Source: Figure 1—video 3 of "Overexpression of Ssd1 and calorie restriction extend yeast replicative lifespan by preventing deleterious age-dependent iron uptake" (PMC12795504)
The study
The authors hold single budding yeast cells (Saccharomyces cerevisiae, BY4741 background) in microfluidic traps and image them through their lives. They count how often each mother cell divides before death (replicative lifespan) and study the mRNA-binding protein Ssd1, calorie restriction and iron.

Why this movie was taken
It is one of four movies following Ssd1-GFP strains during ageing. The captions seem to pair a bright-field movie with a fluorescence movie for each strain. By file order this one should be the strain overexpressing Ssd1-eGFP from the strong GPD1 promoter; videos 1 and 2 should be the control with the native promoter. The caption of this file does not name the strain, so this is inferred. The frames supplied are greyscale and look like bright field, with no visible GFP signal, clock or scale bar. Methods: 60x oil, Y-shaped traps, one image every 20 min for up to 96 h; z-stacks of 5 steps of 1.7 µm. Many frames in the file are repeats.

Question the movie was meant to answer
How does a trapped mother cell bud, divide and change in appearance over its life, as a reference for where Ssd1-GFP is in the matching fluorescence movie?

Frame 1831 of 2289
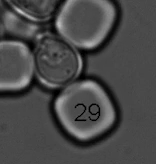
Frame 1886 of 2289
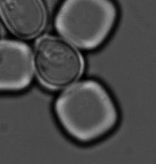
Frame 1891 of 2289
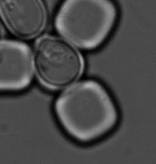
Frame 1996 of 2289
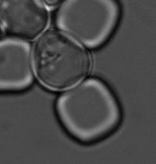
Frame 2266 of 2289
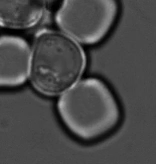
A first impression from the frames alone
Long budless survival with continued swelling after the 29th score. Seen: after 29 is written no clear bud enlarges, yet the mother keeps an intact outline, her inclusions keep changing place, and she widens until she fills all three gaps. At about ten frames per image and one image per 20 min this lasts about 14.5 h, longer than any earlier interval between scores. Known: cell-cycle arrest with continued biosynthesis makes yeast overgrow, and large size can itself dilute cytoplasm and harm function. Inference: her reproductive end and her death are separate events, so replicative count alone misses a substantial part of her life. Whether raised Ssd1 lengthens this phase is open; the strain is only inferred and this is one cell.

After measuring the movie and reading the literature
Old yeast mother survives long after last bud
In one of three filmed lives, an old yeast mother stayed intact for about 14.5 hours after her last scored bud with no new bud seen, and her outline bulged mainly in the last several hours before she collapsed.

The first reader saw a mother that stops budding yet lives and swells for many hours. The tests that would settle why cannot be run: there is no second plane, stage reporter, viability marker or strain label. What follows is one cell.

The timing holds. Images change about every ten file frames and the paper gives 20 min per image. Score 29 appears near frame 1831; she is intact at 2265 and collapsed at 2273, about 14.5 h. The longest earlier gap was about 26 images, 8.7 h, so she had slowed already.

No new bud is seen in the displayed plane. But scores 28 and 29 appear while a bud is present, so they mark budding more than division. A mother-sized neighbour stays pressed against her for about 11 h. The image changes little there (6.9 grey levels per image, against 11.6 and 17.9 in comparable earlier windows). It is probably a packed separate cell, but a retained daughter is not excluded.

'Continued swelling' needs correction. Her size seems to drop at 1833 and jump at 1905 with focus. From 1905 to 2205 the pillars match (correlation at least 0.98). Her lower-left edge is then still for about 5 h and afterwards moves at about 1 px/h, against 0.17-0.38 px/h in the previous cycle. Three other edges move out by 0.6-1.4 px, while the upper-left contact moves in by 1.2 px. One unblinded hand tracing gives about 16% more area. She bulges mainly into one gap, not three.

The best reading is terminal arrest, then late swelling and lysis. The still phase and the later speed speak against steady biosynthesis as the whole story; wall or water failure and trap geometry remain untested.

The long phase occurs in 1 of 3 cells followed to collapse. The control collapsed five images after its last score; the GFP overexpressor about six images after its last bud left. That second cell is not the partner of this movie: image number and bud positions differ. Nothing here ties the phase to Ssd1.

In the text and figures opened, the paper counts divisions and gives neither time to death nor size. The biology is in print. Moreno and colleagues found that most old mothers arrest in G1 and keep growing after the last budding; polyploid work measured a post-reproductive lifespan and described bursting of overgrown cells. Only the still-then-fast time course might be new, and it rests on one confined cell.

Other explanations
(1) Arrest with daughter 29 still attached as the upper-left neighbour, about 0.25. For: bud present at the score; the neighbour area changes little for about 11 h (6.9 grey levels per image), against 11.6 and 17.9 in focus-accepted earlier windows and 15-27 without focus selection; no bud of its own seen. Against: mother-sized within 2-3 h of the score; a similar large cell was there before bud 29; a dark gap opens at 2213-2265 with no visible neck. Not decidable in bright field. 
(2) A bud hidden in another plane or outside the crop, about 0.1. One plane is shown and daughters often leave focus; none is seen over about 43 images.
(3) Focus change as the cause of enlargement: true at 1833-1905; rejected for 1905-2205. 
(4) Cell shifting without growing: weak, since the left, upper-right and lower-right edges also move outward; but the upper-left contact moves inward by about 1.2 px, so part of the bulge may be displacement or reshaping. 
(5) Passive pre-lysis swelling in place of biosynthesis: favoured for the late phase by its speed, not proven. 
(6) Ssd1 lengthens the phase: untestable; the known overexpressor in video 4 does not show it.

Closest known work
Nearest: PMC6744273 (Moreno 2019, passages opened): most old wild-type mothers arrest in G1 before death (76.8% with Whi5 staying nuclear, n = 50) and grow after the last budding at the previous cycle's rate. Same: long terminal stop with enlargement. Different: stage markers and many cells there; here the late edge speed is not the previous rate.
PMC5883977 (passages opened): defines and measures a post-reproductive lifespan, including BY474X haploids, and describes hypertrophic cells that stop reproducing either without death or with bursting. On plates, by dissection.
PMC9444243 (passages opened): senescence slowdown; trap walls deformed by large cells.
PMC6386581 (abstract): overgrowth and cytoplasm dilution. PMC6097839 (abstract): Ssd1 overexpression extends lifespan.
Left as possibly new: only the still-then-fast time course of bulging, in 1 cell.

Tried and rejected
Automatic polar outline jumped between halo rings. Rim-based focus number missed the rim; replaced by pillar correlation. Label detection gave false hits; scores read by eye. Right-gap radius rejected. Video 4 as partner of this movie rejected. My first stillness comparison of the neighbour mixed focus states; with focus selection the contrast shrinks to 6.9 against 11.6-17.9. My first draft called the observation confirmed; the still phase makes it partly confirmed. Seven openly licensed literature searches found no Ssd1 terminal-phase study in the titles and openings returned.

